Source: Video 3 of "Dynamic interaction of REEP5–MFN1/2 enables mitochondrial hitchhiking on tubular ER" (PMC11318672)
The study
The authors examine contacts between the endoplasmic reticulum (ER) and mitochondria in cultured mammalian cells, focusing on REEP5, an ER tubule-shaping protein, and the mitofusins MFN1 and MFN2, proteins of mitochondria.

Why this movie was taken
It is a fluorescence loss in photobleaching test of protein mobility. Four live mouse embryonic fibroblasts lacking both MFN1 and MFN2 were put in hypotonic medium, which swells organelles into large vesicles; imaging began 10 min later. Green is mEmerald on REEP5 (left column) or on Sec61β, another ER protein (right column). Red is mito-RFP, marking mitochondria. Top row (- MFN2): HaloTag alone; bottom row (+ MFN2): HaloTag-MFN2 added back; the HaloTag is not shown as a separate colour. Dashed boxes mark the regions bleached by laser, chosen away from contact sites; bleaching is repeated after each capture. White arrowheads mark ER–mitochondria contact sites. Confocal, one frame every 0.5 s, clock 0 to 5 s. Scale bars 1 µm in the video caption (2 µm in the matching figure legend).

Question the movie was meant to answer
What happens to the green signal at the contact sites during bleaching elsewhere, and does it depend on the ER protein or on MFN2?

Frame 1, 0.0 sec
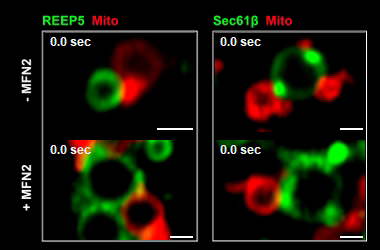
The ER is one continuous membrane, and its proteins normally diffuse through it within seconds. At contact sites it lies tens of nanometres or less from mitochondria, held by protein tethers. REEP5 bends ER into tubules through membrane-inserted hairpins, whereas Sec61β, a tail-anchored translocon subunit, serves here as a comparison ER protein. MFN2 is a mitofusin known to fuse mitochondria and proposed to tether them to ER. Repeated bleaching away from a contact should drain any protein that exchanges freely with the bleached membrane; protein held at the contact, or cut off from that membrane, should stay fluorescent.

Bleaching has had no visible effect yet, so this is the baseline. Hypotonic swelling has rounded ER and mitochondria into vesicles, with labelled rims around dark interiors. Without either mitofusin, the REEP5 vesicle still abuts a mitochondrion, so close apposition does not strictly require them, although light microscopy cannot prove tethering. REEP5 is spread around that rim, while Sec61β has two bright patches beside mitochondria but none at a third apposition. With MFN2 restored, both ER proteins occupy more complex membranes touching mitochondria, and Sec61β is also bright away from them. Brightness alone therefore cannot reveal retention; the rate of loss must.

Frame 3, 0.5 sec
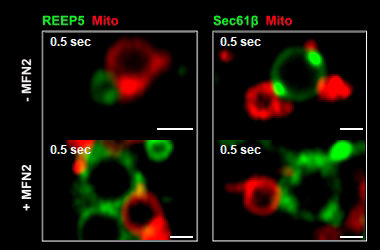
Without mitofusins, the REEP5 vesicle is probably tilting or slipping out of the focal plane rather than losing protein. It loses more than half its displayed REEP5 within half a second, but its outline also shrinks by about a third and its lumen fills in, while the mitochondrion beside it spreads to a larger profile. The fall includes the side facing the mitochondrion. Bleaching would dim the membrane without reshaping both partners, and no bleach box is drawn yet, so this change says little about REEP5 mobility.

With MFN2 restored, REEP5 keeps nearly all its signal at the mitochondrial junction. That difference cannot yet be read as retention, because this more extended ER has not visibly moved or been bleached.

Sec61β shows no common trend. Without MFN2, its two patches beside mitochondria stay at the top of the display range, so a modest change there would be hidden. With MFN2, Sec61β beside the ring-shaped mitochondrion falls by about a third, while a bright body away from that contact persists. The ER there is also changing shape, so membrane movement is the likelier cause.

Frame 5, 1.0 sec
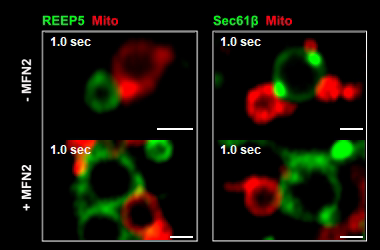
Without mitofusins, REEP5 brightens again over this half second, by about 60% over the whole vesicle and by half beside the mitochondrion, as a full rim returns around a dark lumen. Bleached mEmerald would not recover with the vesicle's outline, so the dip at 0.5 s was mostly a change of focal plane, although the vesicle remains dimmer than at the start. The apposition persists as both organelles shift, and REEP5 shows no enrichment there.

Sec61β in the other mitofusin-null cell keeps two intense patches beside mitochondria while the rim between them stays faint. Freely exchanging protein should even out around so small a vesicle, so these patches probably hold Sec61β or are membrane pockets poorly connected to the rim; folded or stacked membrane could also look bright without trapping anything, and display saturation could hide modest loss.

With MFN2, REEP5 remains at the mitochondrial junction, with slight dimming at most. Sec61β beside the ring-shaped mitochondrion fades a little more, whereas the bright body away from that contact persists, so persistence alone is not specific to contacts.

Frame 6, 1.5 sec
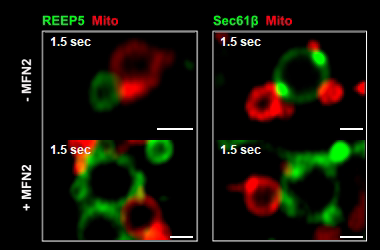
Without mitofusins, the REEP5 vesicle dims again by about a quarter, but the side facing the mitochondrion barely changes. Its mitochondrion, which is not the bleaching readout, dims by nearly a tenth as well, and no bleach box is drawn, so another small shift of focus explains this better than protein leaving the contact. The signal has now gone down, up and down, which is not the course of steady depletion.

In the other mitofusin-null cell, the Sec61β vesicle shifts slightly and both bright patches move with it, each still beside its mitochondrion. The patches therefore belong to the ER membrane or to something attached to it, and they do not visibly lose signal into the faint rim. The third mitochondrion stays apposed without gaining a patch, while its small neighbour moves away, so apposition alone does not concentrate Sec61β.

With MFN2, REEP5 persists at the mitochondrial junction as the surrounding ER rearranges. Sec61β becomes patchier around its swollen ER, but shows no clear further loss beside the ring-shaped mitochondrion.

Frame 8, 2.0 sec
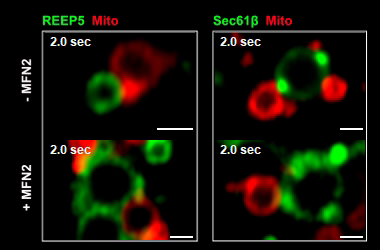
Without mitofusins, REEP5 brightens by about 60% around its whole vesicle, including beside the mitochondrion. Rising signal at the contact is the opposite of depletion, so these swings report mainly the vesicle moving through the focal plane, and free exchange at this contact remains untested.

In the other mitofusin-null cell, the free Sec61β rim dims by roughly a quarter and its two patches beside mitochondria become smaller, though their centres remain at the top of the display range. The patches may therefore be losing signal in step with the rim, and this frame cannot show that they hold Sec61β more tightly. The neighbouring mitochondria change little, but they need not share a focal plane with the ER, and no bleach box is drawn. A slight change in the plane through the vesicle, or wear from imaging, could explain the fall. Whatever concentrates Sec61β in these patches, it cannot be MFN2, because this cell has none.

With MFN2, REEP5 at the mitochondrial junction dims slightly, much as the surrounding ER does. Sec61β gathers into clumps and brightens by about half beside the ring-shaped mitochondrion, so its earlier fading there was not steady depletion.

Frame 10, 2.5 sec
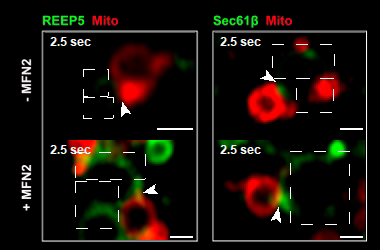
Bleaching now appears to have begun: the boxes show for the first time, and ER signal collapses within them while mitochondrial RFP persists, which argues against focus.

Without mitofusins, REEP5 loses more than nine-tenths of its signal across its vesicle, leaving only a faint arc that includes the contact side just outside the boxes. Protein there probably diffused into the bleached membrane within half a second, although the boxes cover most of this small vesicle and laser light may have spilled past their edges. Sec61β loses almost all of its rim, while both bright patches dim strongly but incompletely. One of these lies inside a box and the marked one outside, so the residue may reflect their much higher starting signal as well as slower exchange.

With MFN2, REEP5 keeps about four-fifths of its signal at the base of the mitochondrial junction, while the strand above it loses nearly half. Boxed ER also keeps signal, about a third in the lower box and two-thirds in the upper, so weaker bleaching could contribute. Sec61β disappears from most of its boxed ER yet stays as bright as before at the contact, so Sec61β too can outlast the first bleach when MFN2 is present. A separate REEP5 vesicle outside the boxes remains bright, as expected for unbleached membrane.

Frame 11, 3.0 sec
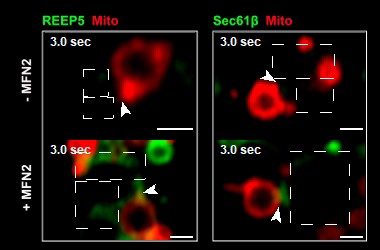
Sec61β is now draining from contacts whether or not MFN2 is present. In the mitofusin-null cell, the patch at the marked contact fades almost to background, although it lies outside the boxes and its mitochondrion stays bright. Sec61β there probably diffused into the bleached ER within about a second, so my earlier idea that the patch firmly binds Sec61β, or is nearly sealed off, now looks wrong. With MFN2, Sec61β beside the ring-shaped mitochondrion also dims clearly, though some remains, as the last boxed ER strands fade.

REEP5 without mitofusins stays depleted at its contact, with no visible resupply. With MFN2, REEP5 remains at the mitochondrial junction but dims somewhat, while boxed ER thins and fades further. The separate vesicle stays bright, so bleaching by imaging alone is unlikely. This fits slower REEP5 exchange at the MFN2-positive contact, but the incompletely emptied boxed ER could still be feeding the junction.

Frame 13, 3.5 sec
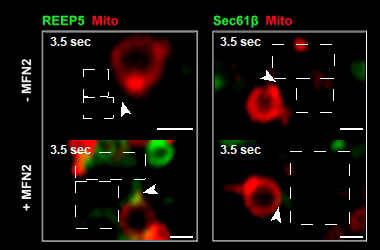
With MFN2 restored, Sec61β continues to drain from its contact while REEP5 stays at its own. Sec61β beside the ring-shaped mitochondrion falls to a faint trace, although that mitochondrion stays bright and in place, so Sec61β probably keeps diffusing into the bleached ER. MFN2 therefore slows its loss at most; it does not hold it there. REEP5 at the mitochondrial junction shows little further loss even as ER in the lower box fades, which strengthens the case for slow REEP5 exchange. ER in the upper box still keeps some signal, so resupply remains possible.

Without mitofusins, neither ER protein returns to its marked contact. In the Sec61β cell, one mitochondrion near the boxes almost disappears while ER outside them brightens, most likely because organelles moved through the focal plane. That brighter ER shows that unbleached Sec61β remains elsewhere in the cell, probably in swollen ER poorly connected to the emptied vesicle.

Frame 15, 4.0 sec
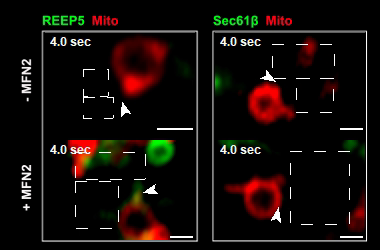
With MFN2 restored, Sec61β has now emptied from its contact: the faint trace beside the ring-shaped mitochondrion is gone, although that mitochondrion is still bright and in place. MFN2 at this contact therefore does not hold ER proteins in general; at most it slowed Sec61β's exit to about a second and a half.

REEP5 still marks its MFN2-positive junction but loses about a quarter of its signal over this half second, leaving some two-thirds of the pre-bleach level at the base. ER in the adjacent lower box fades almost to nothing, and so does most of the unboxed ER between that box and the same mitochondrion. REEP5 at the junction is therefore draining more slowly than its neighbours rather than standing still, and is probably restrained there, perhaps by binding MFN2 or an MFN2-dependent partner. Signal remaining in the upper box still leaves resupply, or a poor connection to the lower box, possible.

Without mitofusins, both marked contacts stay empty. In the Sec61β cell, one bright ER body outside the boxes vanishes as a mitochondrion inside them changes shape, most likely through movement out of focus, while another ER body nearby persists.

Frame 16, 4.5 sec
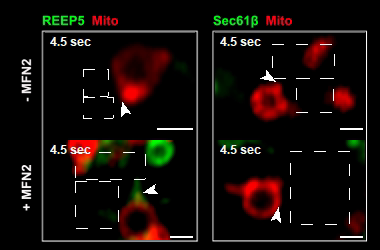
With MFN2 restored, REEP5 holds at the mitochondrial junction after about two seconds of repeated bleaching. Its signal there does not decline over this interval and looks marginally brighter, which a small focus shift or resupply could explain. Only faint strands remain in the lower box, so REEP5 is probably exchanging slowly at this junction. The upper box still contains labelled ER, however, so a feed from that side cannot be excluded.

Sec61β stays absent from its MFN2-positive contact, while ER beyond the box remains labelled, so the loss is local rather than cell-wide.

Without mitofusins, both marked contacts remain empty. In the Sec61β cell, the mitochondrion that had nearly vanished beside the lower box returns brightly, supporting movement through the focal plane rather than RFP bleaching. No Sec61β reappears beside it, so the ER protein's absence there is probably real depletion. The remaining ER body farther away dims, possibly also through focus.

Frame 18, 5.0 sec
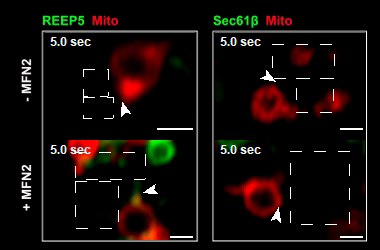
With MFN2 restored, REEP5 still marks the mitochondrial junction at the end, about two and a half seconds after bleaching became visible, but it is slowly draining. Over this interval the base touching the mitochondrion loses about a third of its signal, leaving roughly half its pre-bleach level, and the strand leading toward the upper box loses nearly half, leaving less than a tenth. No labelled membrane visibly links that strand to the ER still glowing in the upper box, which keeps nearly a third of its own signal, so resupply looks less likely but is not excluded. The lower box is now empty, and unboxed ER between it and the same mitochondrion is almost gone. Lying near an MFN2-positive mitochondrion is therefore not enough to preserve signal; the junction itself is the exception.

The other three marked contacts stay dark beside labelled mitochondria. Sec61β drained with or without MFN2, and REEP5 drained without it, so slow loss here goes with having both REEP5 and MFN2. The likeliest explanation is that MFN2 binds REEP5, directly or through a partner, and slows its diffusion. Gradual loss would suit reversible binding: another ER tether, VAPB, stays at mitochondrial contacts for only about half a second at a time (PMC10830423). With one cell per condition and different box layouts and ER shapes, the movie shows selective persistence, not binding itself.

Distant Sec61β-labelled ER also fades in both cells, through focus, movement or slow depletion.

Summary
ER membrane proteins normally diffuse through continuous membrane, so repeated bleaching of one region drains connected ER unless something holds the protein back. From 0 to 2.0 s the swollen ER and mitochondria lay side by side in all four cells, even without mitofusins; brightness then rose and fell, mostly through movement and focus. Bleaching effects appear at 2.5 s. Without MFN2, REEP5 lost over nine-tenths of its signal from its small vesicle by that frame, and the contact was empty by 3.0 s. Sec61β left its rim at once, and its patch at the marked contact faded nearly to background by 3.0 s. With MFN2, Sec61β at the contact was bright at 2.5 s, halved at 3.0 s, a trace at 3.5 s and gone by 4.0 s. REEP5 with MFN2 declined slowly at the mitochondrial junction, to about two-thirds of its pre-bleach level at the base by 4.0 s and half by 5.0 s, while ER in the lower box, and unboxed ER beside the same mitochondrion, almost emptied. Mitochondria stayed beside the depleted contacts. MFN2 therefore probably slows REEP5 selectively, although it does not immobilise it and binding was not seen directly.

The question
REEP5 at the contact persists, dimmed, only when MFN2 is present; without MFN2 it disappears. Sec61β disappears either way. Persistence thus depends on both the ER protein and MFN2. The 2.0 to 2.5 s change shows the REEP5 loss without MFN2, 2.5 to 4.0 s the Sec61β losses, and 2.5 to 5.0 s the slow decline of REEP5 with MFN2. The movie answers clearly for these four cells but only partly as a general rule: there is one cell per condition, the boxes cover most of the small MFN2-free REEP5 vesicle, laser light could spill past box edges, and the upper box in the MFN2-positive REEP5 cell still keeps nearly a third of its signal at 5.0 s, so weaker bleaching, resupply or poor connection could contribute.

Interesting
1. Sec61β starts in two intense patches beside mitochondria without either mitofusin, and both outlast the free rim by about half a second, including the one inside a bleach box. Stacked or narrowly connected membrane, or another tether, could concentrate it reversibly, but a much higher, display-saturated starting signal could also explain the lag. The patches are clear; the cause is a guess. Electron microscopy of the same cell and depletion of other tethers would test it.

2. With MFN2, Sec61β takes about 1.5 s to leave its contact, longer than without. MFN2 contacts might slow passage of ER proteins generally, but ER shape and box distance could explain this. Confidence is low; matched geometries, diffusion modelling and a lumenal ER marker would help.

3. REEP5 drains from the strand above the junction faster than from the base overlapping the mitochondrion: by 5.0 s less than a tenth remains in the strand and about half at the base. The slow pool may be confined to the contact itself, exchanging by reversible binding. In another movie of this study, a triple REEP5 C-terminal fragment follows HaloTag-MFN2 rather than the ER lumen marker, which supports an association. Confidence is moderate, because overlap is near the resolution limit and the strand lies closer to the upper box. Single-molecule tracking of REEP5 with labelled HaloTag-MFN2, including binding-deficient mutants, could test it.

